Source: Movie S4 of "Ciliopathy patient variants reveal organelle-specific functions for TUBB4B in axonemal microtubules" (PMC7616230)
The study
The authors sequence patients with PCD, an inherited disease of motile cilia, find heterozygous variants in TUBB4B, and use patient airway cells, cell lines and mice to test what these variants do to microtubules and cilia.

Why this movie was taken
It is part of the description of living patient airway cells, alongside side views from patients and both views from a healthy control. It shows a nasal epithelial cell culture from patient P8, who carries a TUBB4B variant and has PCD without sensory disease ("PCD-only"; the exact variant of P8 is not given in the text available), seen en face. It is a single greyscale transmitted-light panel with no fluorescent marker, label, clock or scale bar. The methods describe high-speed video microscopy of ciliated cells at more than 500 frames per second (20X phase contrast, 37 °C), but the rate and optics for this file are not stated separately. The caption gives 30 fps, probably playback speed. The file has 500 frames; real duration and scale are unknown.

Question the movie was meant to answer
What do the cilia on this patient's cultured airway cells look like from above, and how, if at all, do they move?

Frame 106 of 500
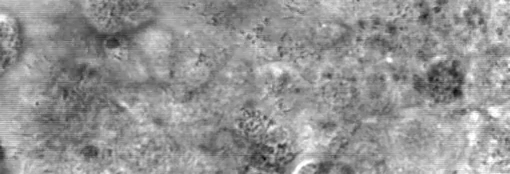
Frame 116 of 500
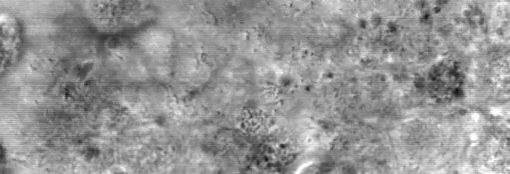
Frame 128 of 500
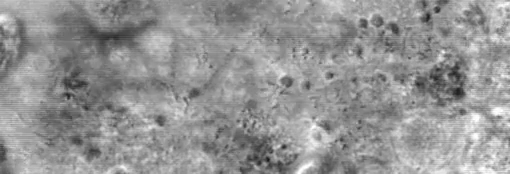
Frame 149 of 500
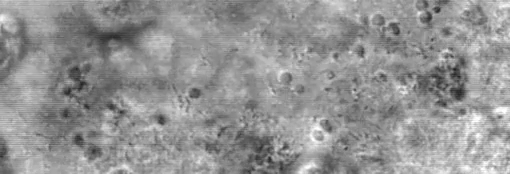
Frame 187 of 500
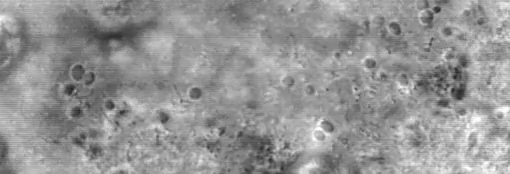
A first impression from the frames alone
A whole fan of rods may drive one large rounded body, suggesting a shared or fused ciliary end. Seen: at 106-128 several rods diverge from one base and fold into a single column every nine frames. When focus moves up, rounded bodies at the far ends swing with the same nine-frame rhythm. The largest body is smooth-edged, keeps its size and is much wider than any thread in view. Known: an airway cilium is about a quarter of a micrometre thick, so a body this wide relative to a thread is far beyond a normal tip. Inference: beyond the notes' 'swollen end' reading, several axonemes may end in one common membrane sac or be stuck into one bleb or mucus droplet. One load on several cilia would make them beat together, giving a regular tuft while neighbouring tufts stay unlinked.

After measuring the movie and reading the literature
Swollen cilia tips need no shared end
In one tuft of this patient's airway cells, two of four neighbouring rounded bodies drift out of step with or keep time with the largest one, and nothing shows a whole fan of cilia driving it, so swollen tips on separate cilia, which the paper already reports, remain the best reading although the cilia per body cannot be counted.

What could not be settled comes first. The movie does not let anyone count the cilia entering the largest rounded body (A), and my attempt to show which body the visible stem follows failed its control: spots with no stem lock to B's halo just as well. The case therefore rests on rhythm, size and the paper's own electron micrographs.

The bodies are real. A has a smooth edge, stays about 14 pixels wide in ten sharp frames and swings every 8.8 frames. Most other bodies measure 10.5 to 12.4 pixels, so A is large but not exceptional; one body gave inconsistent readings.

The fan is only partly there. At 114-116 and 123-125 dark lines run towards both A and its neighbour B, and the supposed fixed base is largely an out-of-focus body, C. The first reader was right that the tuft looks regular in those frames: A and B are almost in step from frame 5 to 115 (slip 0.23 cycle). It does not last. B then slows to about ten frames, and A gains four cycles on it between 165 and 490; D slips by nine, though D may sit on another cell. So 2 of 4 neighbours unlock from A. The other two, C and a small body E, stay in step throughout, which contact, overlap or a joined end could each explain. Slip between bodies shows that A, B and D are not one load; it does not show that A holds a single axoneme.

Other movies fit swollen tips on separate cilia. In side view of the same patient one bulb on a stalk swings beside another that hardly moves. Round bodies also appear in patient P1. I saw none in sampled frames of two controls.

The paper reports the swollen tips. The caption says 'short, bulbous cilia and disrupted beat'; micrographs show stalked bulbs, one bulb with a single partial axoneme, and for P8 itself a single stalk with splayed microtubules; Fig. S15 draws one axoneme per bulb. Neither a bulb with several axonemes nor a literature match turned up.

I conclude that the observation is partly right and the fusion idea unsupported but not excluded. What is left as new is small: in one cluster, some swollen tips drift apart and others keep time. Serial sections through one such body would decide how many axonemes it holds.

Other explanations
1) Several axonemes end in one membrane sac (first reader). For: A is widest, and C and E (2 of 4 neighbours) never slip against it. Against: no such bulb in any figure viewed or in tomogram S1; B and D slip. Not excluded. About 10%.
2) Mucus droplet, detached bleb or debris stuck to one or more cilia. For: transmitted light cannot show content and no mucolytic wash was done. Against: steady size, S5 stalk, similar bodies in 3 of 3 live patient movies and none seen in 2 control movies, membrane-bound bulbs in TEM. About 10%.
3) Optical artefact. Against: sharp edges and steady diameter over 10 frames. About 2%.
Separate question, why A, C and E keep time: contact, overlap in the image or fluid coupling between separate cilia is likelier than a joined end. C moves only about 2 px and is squeezed when A comes down. Not tested. The early A-B step could likewise be coupling or chance: their locking at 5-115 (0.87) is only just above the shifted-data 95% level (0.84).

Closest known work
Nearest: PMC7616230 (source; opened at passages, figures and movies). Same movie, with swollen tips and disrupted beat stated. Left over as new: only that individual swollen tips in one cluster can drift apart (2 of 4) or stay in step (2 of 4), a small detail of 'disrupted beat'. PMC10820790 (Tubb4b mouse; opened at passages): very few short cilia in mutant trachea; no hit for bulb, swollen or bulge. PMC10586200 (IFT74; opened at passages): short sparse airway cilia with disorganised microtubules; mentions bulging tips in IFT-A disease. PMC13178666 (RPGR; opened at passages): the words searched gave no swollen or fused airway cilia. Searches for shared-membrane airway cilia showed no match in titles or openings; this does not prove absence.

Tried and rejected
Stem-follows-B test: withdrawn, its ring control locks to B just as well. First template tracking of A jumped to C and gave a false 4.3-frame period. Locking values of 1.0 in a check were a code error. Low-focus lock maps could not sort rods between A and B, because the two were nearly in step then. Rod counting and width too noisy. Locking against time-shifted data is a weak test here: nulls over short windows reach 0.9, so for A-B the steady slip is the better measure. In S5 the lower bulb carries the same 31-kept-frame period as the upper (every second file frame was kept), perhaps contact or overlap; only the amplitude contrast is used (sd 2.8/4.1 against 0.6/0.3 px).

